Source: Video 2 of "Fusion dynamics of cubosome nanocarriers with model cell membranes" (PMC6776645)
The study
The authors flow cubosomes (lipid nanoparticles with a cubic internal structure, about 200 nm across) over supported lipid bilayers on glass in a microfluidic channel, and use TIRF microscopy, which lights only a thin layer near the glass, to follow individual particles.

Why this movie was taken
It is one of three films with different lipid and liquid combinations. Here monoolein cubosomes with 1% of the positively charged lipid DOTAP meet a DOPC bilayer containing the negatively charged lipid DOPS, apparently in water (another film is labelled as buffer). There are no cells. The cubosomes carry a hydrophobic fluorescent dye (R18 in the methods); the bilayer is also dye-labelled. The paper describes dark spots in such bilayers as DOPS-rich domains and the brighter continuous area as DOPC-rich. Single panel; colour appears to show intensity, purple low to yellow high. Flow 50 µL/min; playback 4x real time. No clock or scale bar is visible; DOPS content (40:100 to DOPC in the matching figure) is not stated for the film.

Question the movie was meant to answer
What happens, where and how fast, when charged cubosomes reach a bilayer with two kinds of lipid region?

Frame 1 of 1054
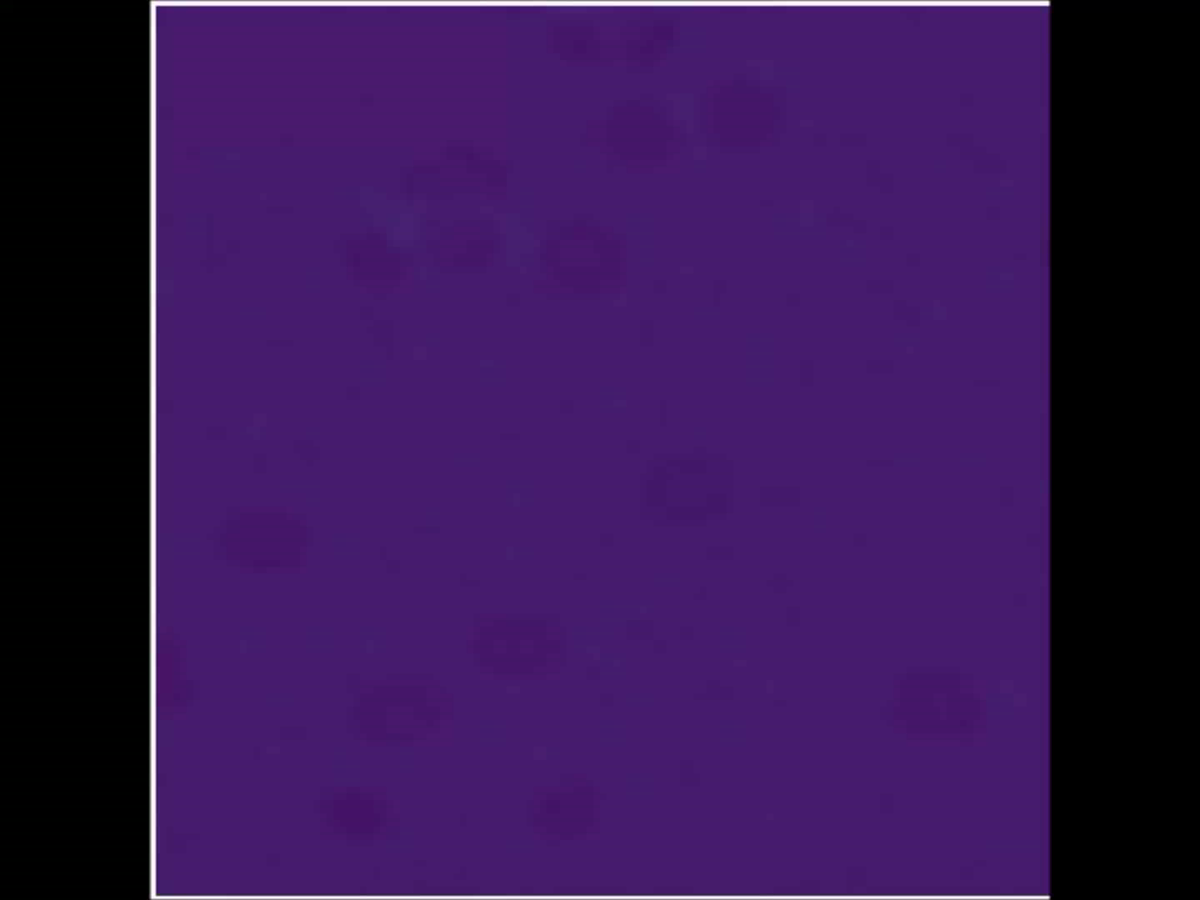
The system is a supported lipid bilayer, a stand-in for a cell membrane, resting on a thin water film over glass. DOPC is zwitterionic and forms a fluid sheet in which lipids normally diffuse sideways; DOPS adds negative charge. Monoolein cubosomes, each a folded bilayer threaded by water channels, will arrive by flow. Their 1% DOTAP should draw them electrostatically to DOPS, most strongly in water, where few ions screen the charge. On contact a particle could bounce off, stick intact, or fuse and release monoolein and R18 into the sheet. Because TIRF excites only dye near the glass, a docked particle should appear as a bright point, while fused lipid should spread as a widening glow.

At the start the membrane seems to be in its resting state, before any clear cubosome arrival. The continuous, evenly dim area fits an intact DOPC-rich phase, and about fifteen scattered, rounded darker patches fit the domains the paper calls DOPS-rich, probably dim because they exclude the membrane dye. Darkness alone cannot rule out bare gaps in the bilayer. Several patches have slightly lighter centres, though contrast is too weak to interpret these. A few faint brighter smudges between upper domains could be early dye or uneven background; no docked particle is distinct.

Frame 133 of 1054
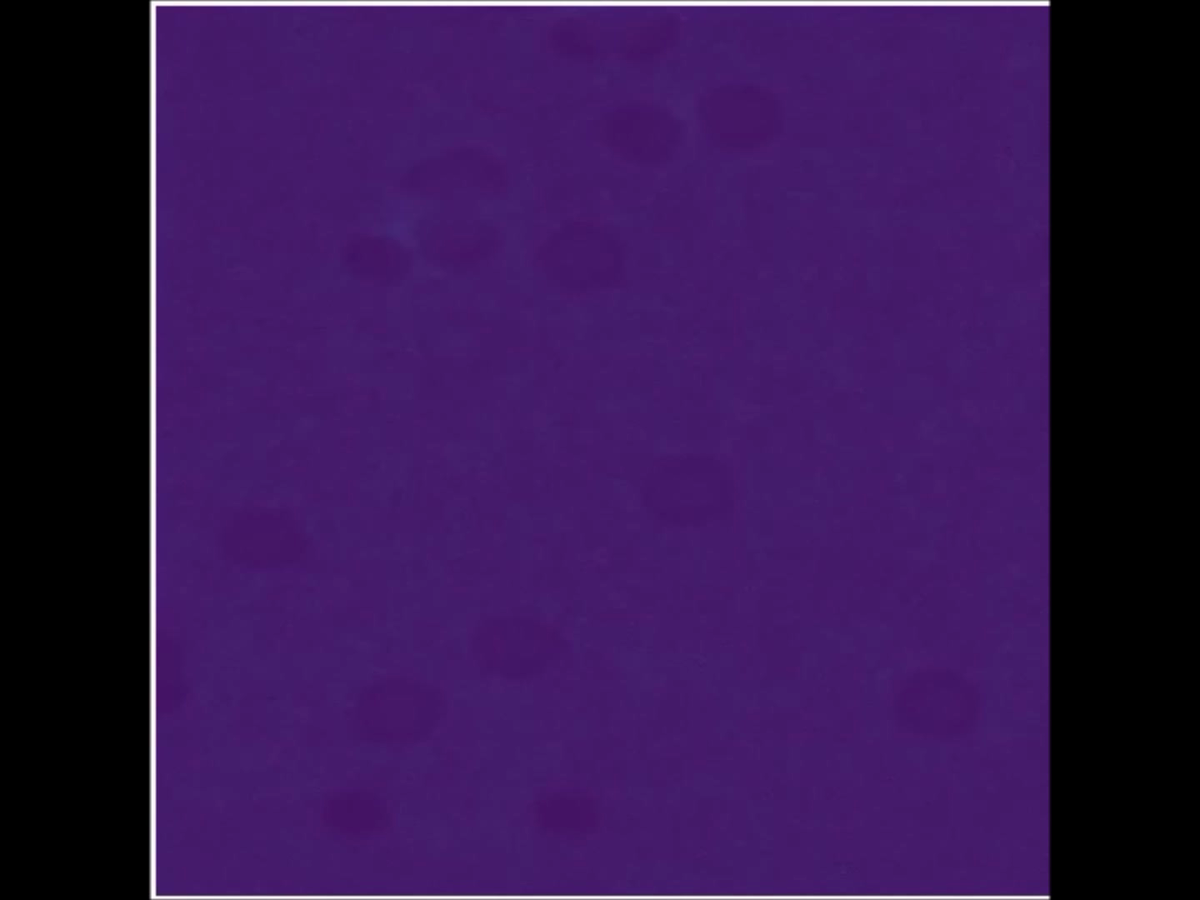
The bilayer is still at rest: no cubosome has visibly docked or fused, and the membrane dye stays evenly spread through the DOPC-rich phase. The DOPS-rich domains keep their places and outlines, and even close neighbours in the upper clusters neither drift nor merge. Freely mobile fluid domains would be expected to wander and coalesce on contact, so these are probably held in place, perhaps by drag or pinning at the glass. Individual lipids could still be diffusing, which uniform dye cannot reveal. Stillness also does not exclude pinned gaps in the bilayer.

The faint bright patch wedged between three upper domains persists without sharpening or spreading. That argues against a fresh fusion event, whose R18 should spread outward, and favours a little excess lipid or dye already there. The lighter centres are hard to see in any one frame, but averaged over the interval they recur in the larger domains, a few per cent brighter than a rim that is itself clearly dimmer than the sheet; the smallest domains lack them. They are probably real structure, which makes uniformly empty gaps less likely, though an optical or compression effect is not excluded. This interval therefore serves as a baseline for later arrivals.

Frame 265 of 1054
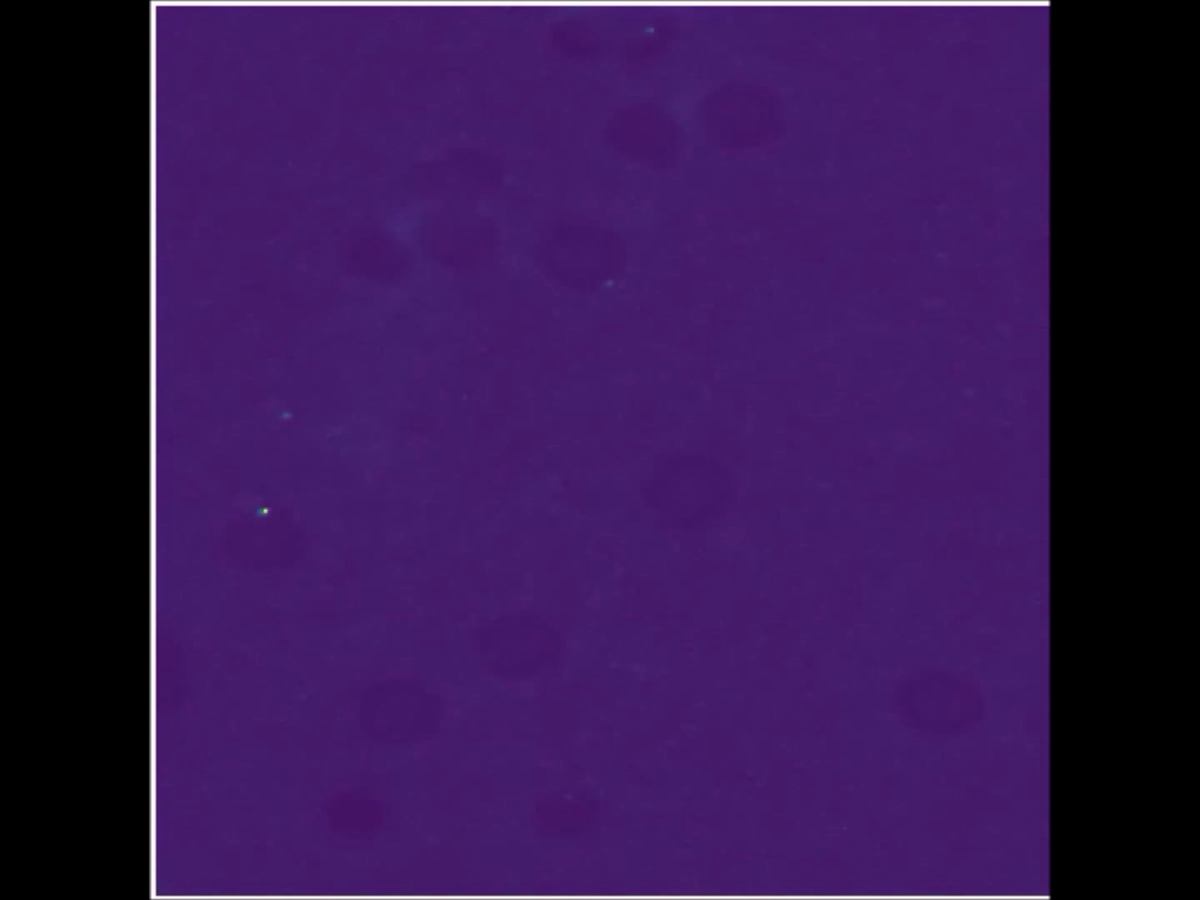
Cubosomes are now reaching the membrane, and their early behaviour seems to differ by location. Bright points, probably R18-loaded particles, appear mostly in the last third of the interval. Several stay put at or just inside domain margins: the brightest on the upper rim of the left-hand domain, others beside the upper domains and a faint one in a lower domain. Their compact, lasting signal fits docking without full fusion. DOTAP's attraction to DOPS may hold them, and the boundary itself may help through packing defects.

Over the DOPC-rich phase, points are more fleeting. One left of centre has gone by this frame, leaving a faint, broad haze about where it sat. That would fit fusion, with R18 and monoolein diluting sideways into a fluid bilayer, but the particle could instead have detached or moved to a new point nearby. The domains keep their outlines, so these few arrivals have not visibly reorganised the membrane.

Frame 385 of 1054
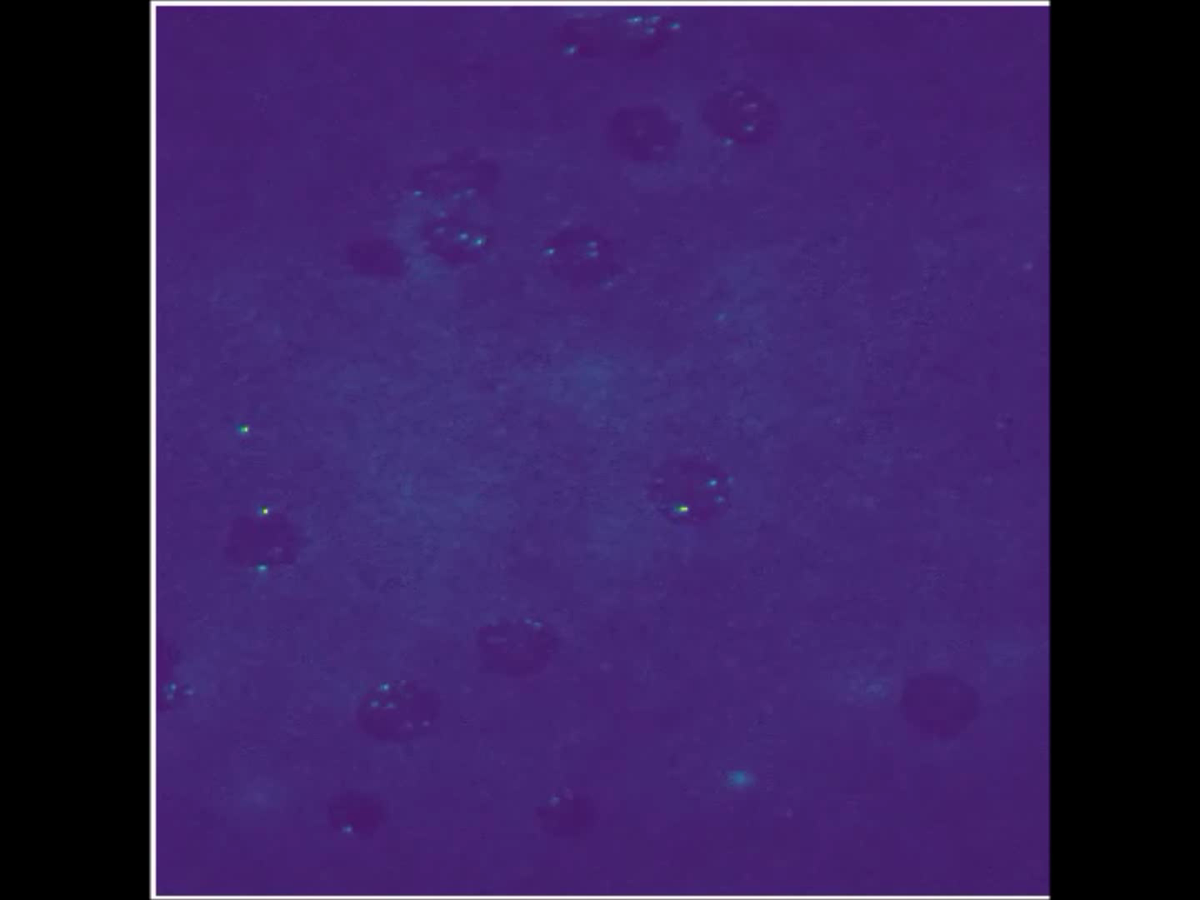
The cubosomes now separate into two fates, set largely by the lipid beneath them, and arrivals quicken in the second half of the interval. Over the DOPC-rich phase, most land as soft-edged spots that broaden and fade, while the surrounding membrane brightens, strongest near the centre. This fits fusion, with R18 and monoolein spreading sideways, and supports that reading of the earlier haze. Because the domains stay dark, the dye is probably in the continuous membrane rather than in the liquid above.

In and around the DOPS-rich domains, particles instead gather as compact points that hold position, as in the central domain. DOTAP–DOPS attraction probably captures them without full fusion, though pinning at bare gaps would look similar. Charge is not the whole rule: one compact particle persists in the DOPC-rich phase above the left-hand domain. Several domain margins now look ragged, perhaps from lipid exchange or edge-bound particles, although the brighter surroundings also sharpen their contrast.

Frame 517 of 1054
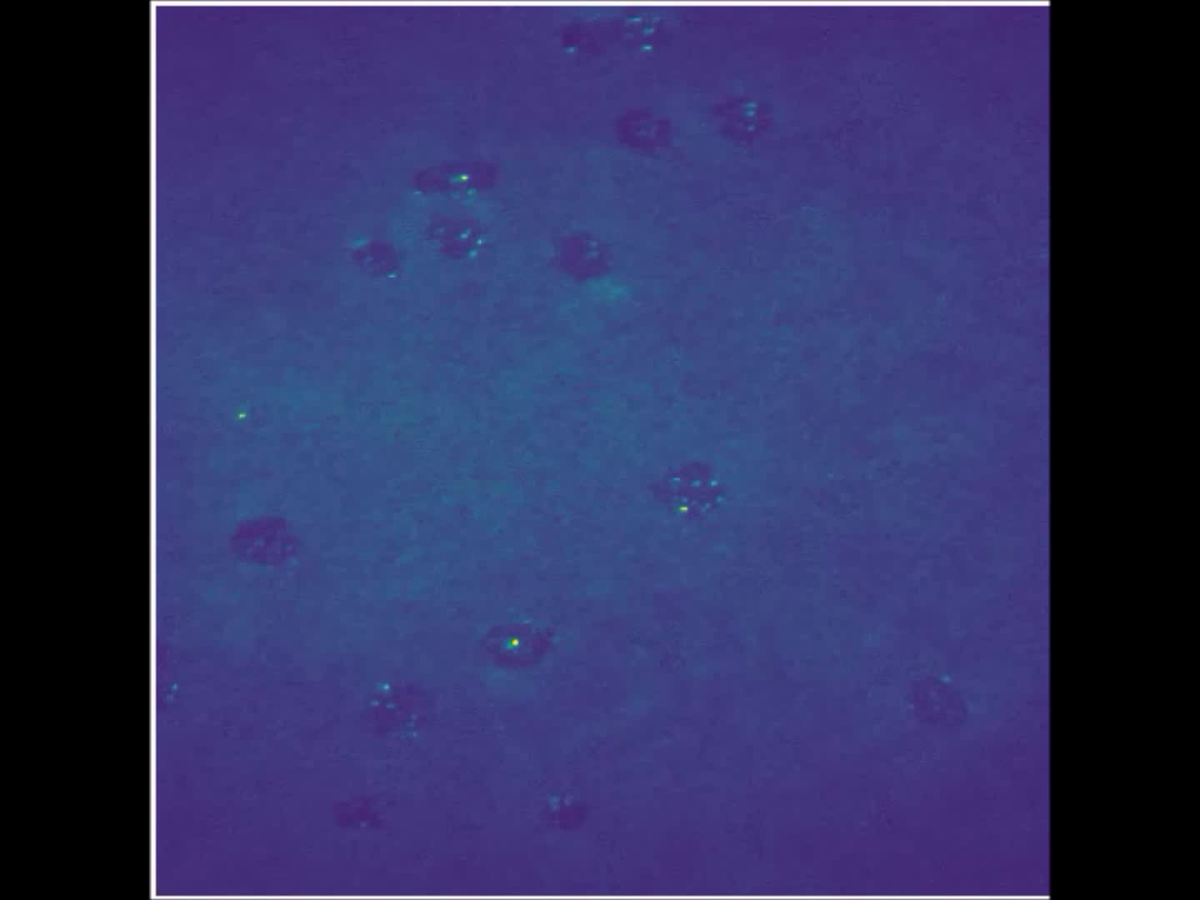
Repeated fusion is now remodelling the membrane: dark DOPS-rich domains shrink inward from ragged edges while staying in place, most plainly the isolated lower-right one. The earlier suggestion that brighter surroundings sharpen their ragged margins is therefore incomplete, because the borders really retreat. Monoolein and DOTAP are probably mixing into domain edges, with DOTAP neutralising DOPS. Added lipid expanding the sheet into bare gaps would look the same. The DOPC-rich phase brightens steadily, still most left of centre, as fusion glows appear and dissolve into it, so R18 arrives faster than it dilutes.

Domain-edge capture can also be temporary. A particle at the lower margin of the upper-central domain stays compact for a while, then becomes a spreading glow there, which fits delayed fusion, perhaps as the retreating border exposes it to DOPC. The left-hand domain's rim particle also disappears; a brief glow nearby may be its fusion or another arrival. Particles inside domains largely persist, and the compact particle in the DOPC-rich phase shifts slightly without fusing.

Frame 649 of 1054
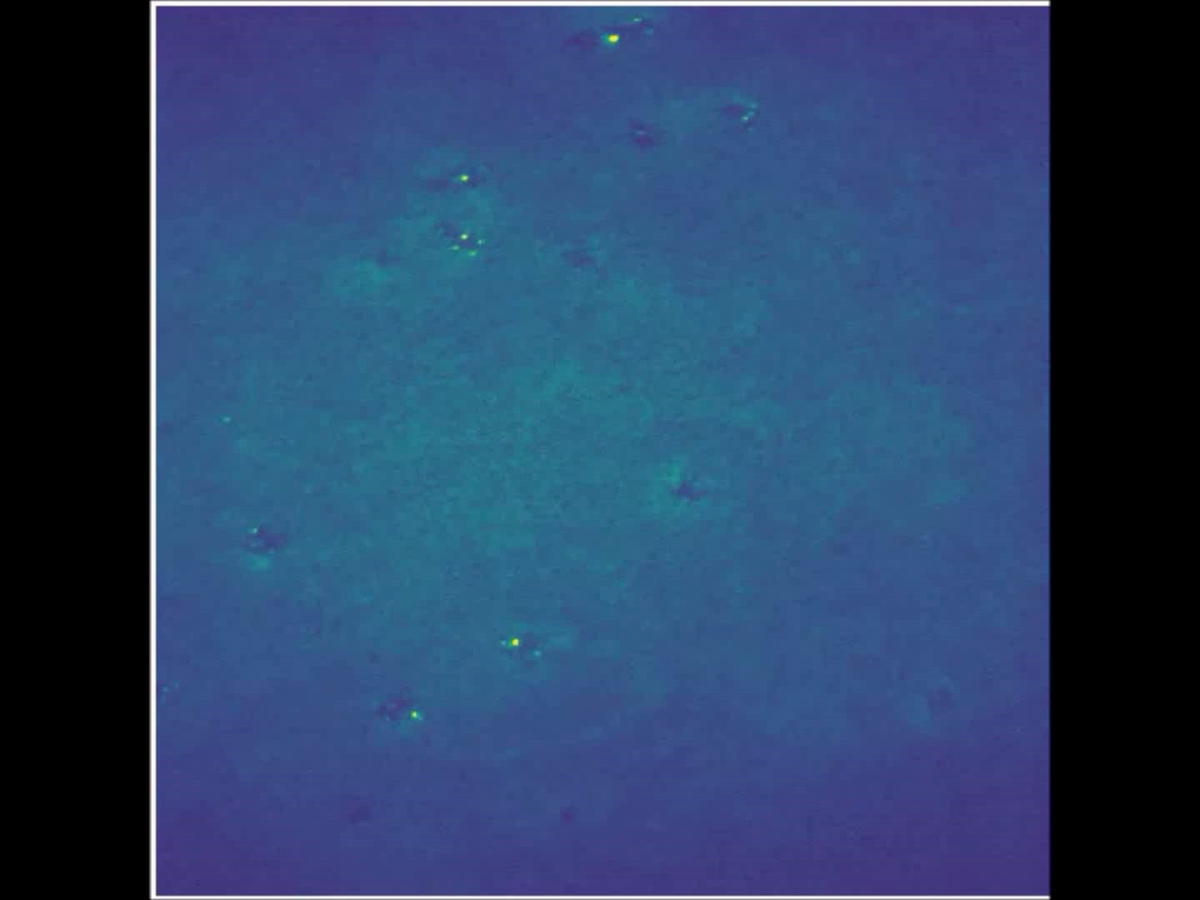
The domains are now being consumed: their borders keep retreating in place, and the summed dark area falls to about a tenth of what it was at the start of the interval. The lower-right domain, which holds particles at its edge through much of the interval, ends as a faint remnant beside a diffuse, fusion-like glow. The two lowest shrink to small dark remnants although few fusion glows appear beside them, so added lipid probably reaches them by spreading through the sheet. In other supported bilayers, unsaturated lipid added at a patch edge can dissolve ordered domains inside the patch (PMC13629676).

As borders retreat, many captured cubosomes are lost. The central domain sheds its compact points over the interval and ends with a diffuse glow around its remnant. The small domain on the left of the upper cluster keeps a lower-margin particle almost to the end, then a glow replaces both. This strengthens the delayed-fusion reading, with contact with the fluid sheet as the likely trigger. It also fits filling gaps, since advancing bilayer edges interact with adsorbed vesicles as supported bilayers form (PMC11869362).

Particles still beside dark remnants often persist, including the bright one in the lower-middle domain. The compact particle in the DOPC-rich phase dims and shifts, suggesting loose attachment. The membrane brightens broadly, though uneven illumination may exaggerate the central maximum.

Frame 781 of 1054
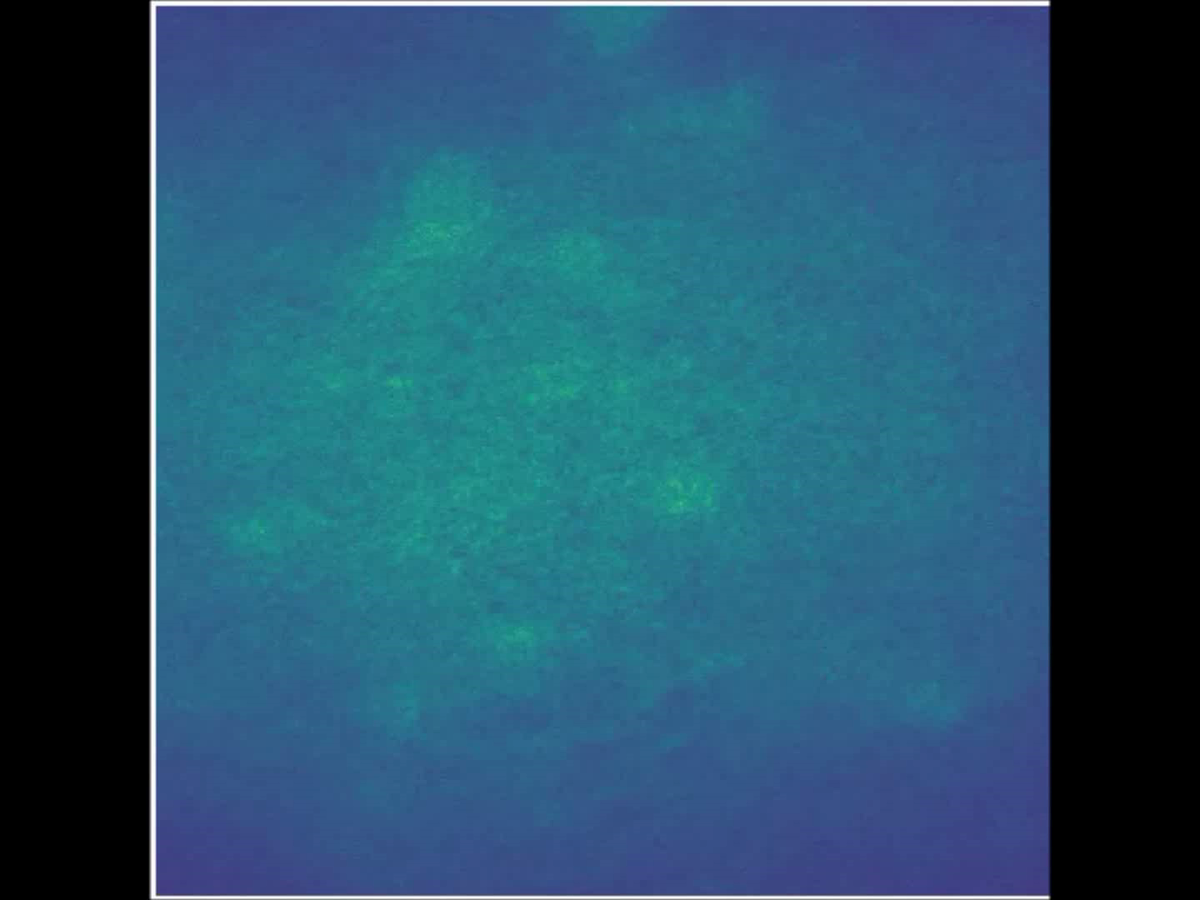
The last dark DOPS-rich remnants disappear and, at most sites, the membrane's contrast inverts: they become diffuse patches brighter than the surrounding sheet. Not every domain does this. The two lowest sites and the left member of the upper pair, which had captured few particles, end nearly level with the sheet, so leftover cubosome cargo may make much of the excess. The upper-left patch also covers the gap between domains that was bright from the start. The central remnant shrinks as a dark spot ringed by glow, then closes with no compact particle there; particles lost earlier at its border may have supplied that lipid.

The patches are larger than the final remnants and persist, unlike fusion glows that dissolve. R18, which is cationic, may be held by leftover DOPS, or excess monoolein may remain. Simple refilling of bare gaps with ordinary bilayer would not predict this excess brightness, although gaps filled with cubosome lipid could.

Captured cubosomes lose their compact signal at different times, and none remains distinct. The lower-middle particle clearly outlasts its dark patch before giving way to a glow, probably late fusion. Contact with the fluid sheet is therefore not an immediate trigger, as I had implied; some slower step, perhaps charge neutralisation, probably matters too. The whole membrane keeps brightening, so dye is probably still being delivered.

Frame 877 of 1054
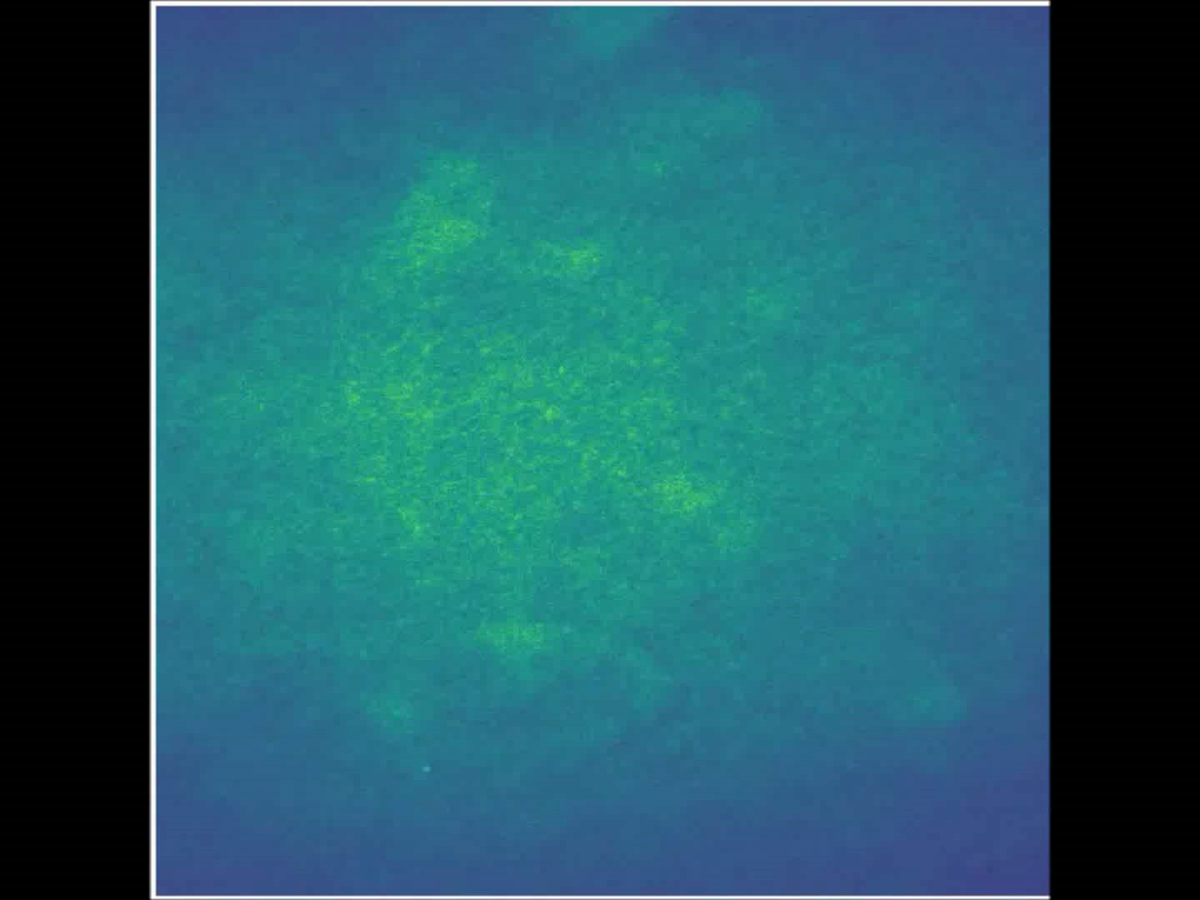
The membrane now behaves as a largely continuous, receptive sheet: new cubosomes fuse without lasting capture, and no dark domain reopens. Right of centre, a compact particle appears late in the interval and is soon replaced by a soft haze at the same spot, which fits docking followed by fusion. Earlier, glows near the centre broaden and merge into the sheet. The loss of compact, long-lived particles along with the dark domains supports those domains having been the capture sites.

The former domains still leave a chemical or structural imprint. Patches at the upper left, right of centre and below centre stay put and brighten with the sheet, while fusion glows nearby dissolve, so they probably retain R18 or excess lipid rather than awaiting simple mixing. The far-left patch fades, however, so I was too broad in calling all these patches persistent. Membrane brightening continues, which suggests that dye uptake has not reached a plateau.

